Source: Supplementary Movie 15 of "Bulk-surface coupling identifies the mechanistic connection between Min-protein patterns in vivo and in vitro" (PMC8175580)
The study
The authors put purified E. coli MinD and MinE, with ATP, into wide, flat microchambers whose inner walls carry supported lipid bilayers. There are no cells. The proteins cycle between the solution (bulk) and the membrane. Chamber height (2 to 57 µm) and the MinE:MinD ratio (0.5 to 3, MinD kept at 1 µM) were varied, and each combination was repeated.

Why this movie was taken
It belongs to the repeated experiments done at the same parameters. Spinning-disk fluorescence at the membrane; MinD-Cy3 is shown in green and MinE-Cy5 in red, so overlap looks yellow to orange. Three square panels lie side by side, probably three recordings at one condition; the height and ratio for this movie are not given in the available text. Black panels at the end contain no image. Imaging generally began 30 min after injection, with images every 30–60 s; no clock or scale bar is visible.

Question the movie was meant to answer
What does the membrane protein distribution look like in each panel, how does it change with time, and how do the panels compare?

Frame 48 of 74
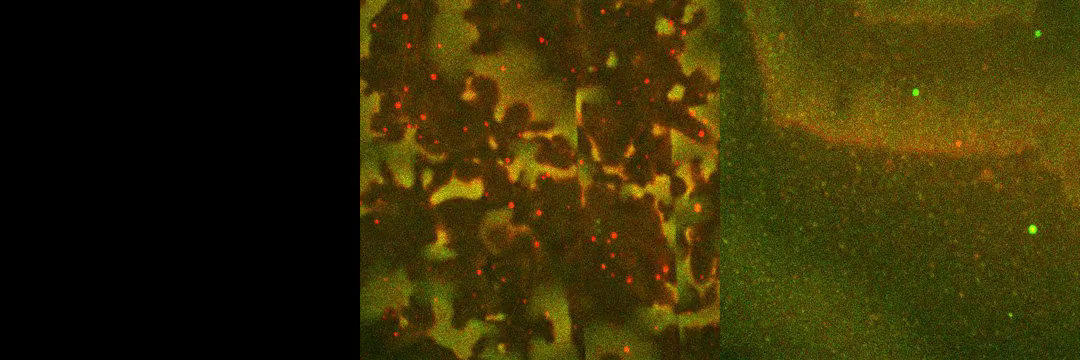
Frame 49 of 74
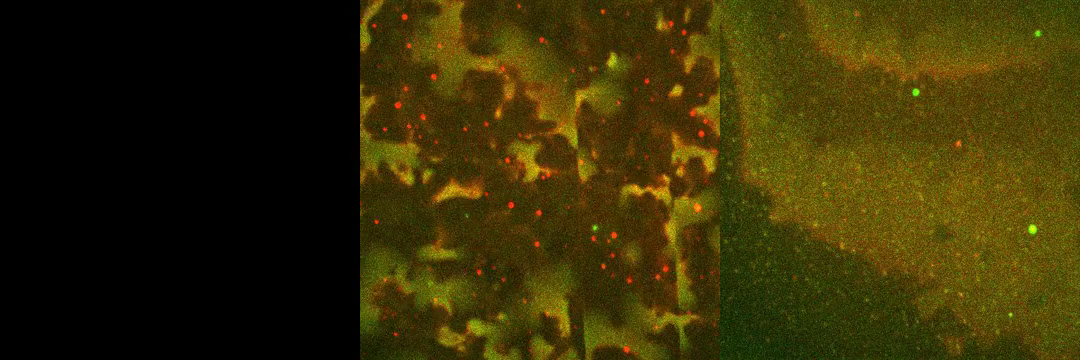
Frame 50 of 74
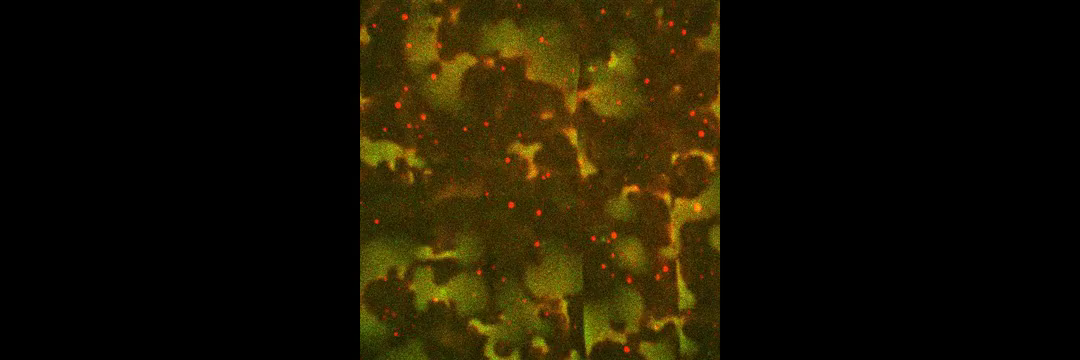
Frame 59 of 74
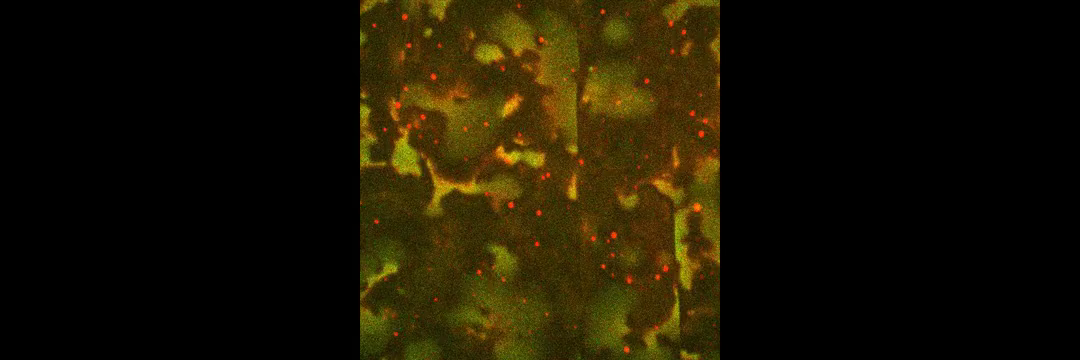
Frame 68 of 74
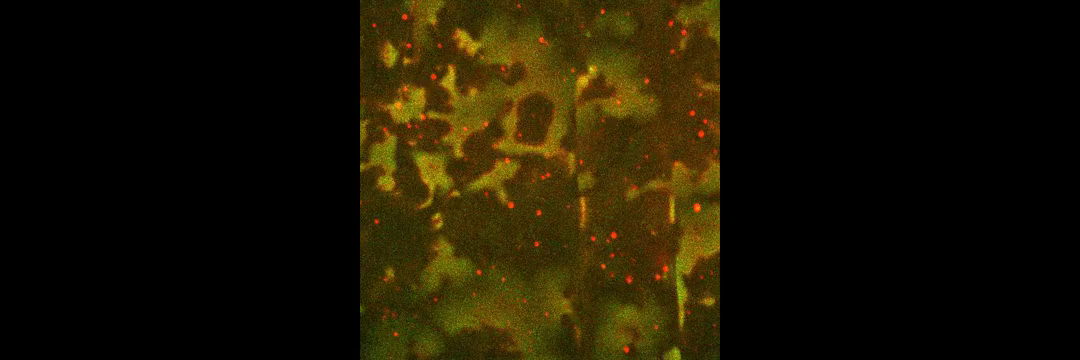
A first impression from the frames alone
The same membrane site starts new MinD domains cycle after cycle. Seen: new MinD domains appear next to the seam and the same fixed speck at about frames 39-40, 49-50, 58-59 and 66-68. Each then opens a MinE-rimmed hole and spreads a front downward. The later rounds look alike: frame 62 resembles frame 70, and frame 64 resembles frame 73. Inference: this membrane may act as a fixed pacemaker, perhaps because the speck, a lipid defect or the seam favours MinD binding. The notes stressed that shapes do not repeat exactly and did not report this repeated origin.

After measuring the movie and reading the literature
MinD domains restart near a faint fixed band
In one recording of disordered bacterial Min protein patterns, new MinD domains repeatedly began near a faint, immobile curved band beside a membrane seam, clearly so only late in the movie, and mostly not at the bright speck that first drew attention.

The cause of this repeated origin is untested, and several measurements limit the claim. In one chamber with irregular Min patches, which the authors call standing-wave chaos, the first reader saw MinD restart near a bright speck beside a seam.

The recurrence is partly real. MinD reappears just right of the seam, near x 252, y 94, in 9 cycles, but that spot precedes all four neighbouring test points in only 3 of 9. The clear, repeated V-shaped starts are the last three cycles. Frames 64 and 73 correlate at 0.68 there, against 0.43 panel-wide.

The speck is usually not the origin. In the reader's f39-40 round the domain does start at its side, but the other three rounds start 28-43 pixels away. Its edge goes first in 3 of 9 cycles. Across the panel, new domains favour neither specks nor the seam. The seam does block spread.

The late origins sit on a faint curved band, about 8-12% dimmer than its flanks in both channels throughout. Band points precede both flanks in 28 of 41 late onsets, more than any of 380 shifted copies, but only 26 of 62 early ones. Their phase lead outranks shifted copies in both halves. A pacemaker should also run faster. Late in the movie the band's period is 8.6 frames against 9.3, which is borderline and shared with nearby flanks; early there is no difference.

I infer that a fixed irregularity tends to set an early phase here. It could be the bilayer, the roof or the height; the lipid channel is not shown. The strongest rival is ordinary phase memory: 16 panel sites recur against about 5 by chance, and 3 of 4 other standing-wave panels remember leading places for a few cycles. I also picked the band after seeing a lead map. There is one recording, and Movie 12 repeats it.

The paper uses the movie to show threefold multistability, probably at 15 um and E:D 2. Figures 1, 3 and 4 and Supplementary Figs 9 and 10 show no analysis of origins. A reviewer did list membrane surface defects as a known influence. Heterogeneity-set wave origins are classic elsewhere. This is a possible new case of a known kind, useful mainly as a caution about chamber irregularities.

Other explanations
1. Ordinary phase memory in slowly changing standing-wave chaos, no structural cause (about 35%). For: 16 recurrent sites; 3 of 4 other standing-wave panels remember leading places for a few cycles, fading to about 0.1 by 4-6 cycles in two; only the last 3 cycles are stable; early period not shorter. Against: the band's lead exceeds all shifted copies in both halves, though the early onset count is weaker (share 0.047). The dimness could be made by dynamics, since new domains are dim; it is weaker in low-percentile frames (green 0.96-0.97, red 0.92-0.95; red early at the 13th percentile, not significant).

2. Speck as pacemaker (about 4%). For: the domain abuts it at f38-39 and its edge starts before the band site in 3 of 9 cycles. Against: 3 of the reader's 4 rounds start 28-43 px away, middling lead, no panel-wide attraction to specks.

3. Seam as pacemaker (about 4%). For: it blocks spread, and remnants cling to it. Against: origins not enriched along it; negative late lead at the seam beside the speck (map).

4. Optical shadow or display artefact (about 2%). A shadow alone would not advance phase.

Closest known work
Nearest opened paper: PMC7314552 (passages). In frog-egg extract, waves start where the period is shorter; it cites dust-particle target patterns in chemical media. Same: a heterogeneity sets repeated wave origins through a shorter period. Differs: other chemistry, nuclei identified as the cause. What is left as new: one Min recording in which an accidental faint band tends to lead, with cause untested.

PMC4855178 (opened, passages): theory of waves from interfaces in heterogeneous oscillatory media; generic, one-dimensional.

PMC6117030 (opened, passages): simulated Min waves guided by patch edges and grooves, as in cited experiments; steering, not recurring origins at a flaw.

PMC8155659 (opened, passages): MinD variants with standing waves on flat membranes; no recurring origin in the passages found.

PMC9177070 (not opened, abstract opening seen): wave-mode selection in artificial cells.

Eight searches gave no Min paper on an accidental membrane feature as pacemaker; they match only titles and abstracts, and the source's reviewer treats defects as a known influence.

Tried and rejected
Speck as general origin: rejected by distance, lead and enrichment, although it starts first in 3 of 9 cycles. Seam as general origin: rejected. My own earlier wording that the last four cycles all begin on the band: withdrawn, because at f40 the speck's edge and the point above lead by 2 frames. First origin detector missed domains merging with remnants, replaced. Multi-cycle memory windows failed on the simulation; rerun per cycle, still a weak control. Lead versus low variability (r -0.41) mostly vanished with log signals (-0.12). In early frames flank lags were inconsistent (20 px below: -1.5 frames, 5 of 10 columns). Band as barrier: rejected. One run gave no output, rerun.

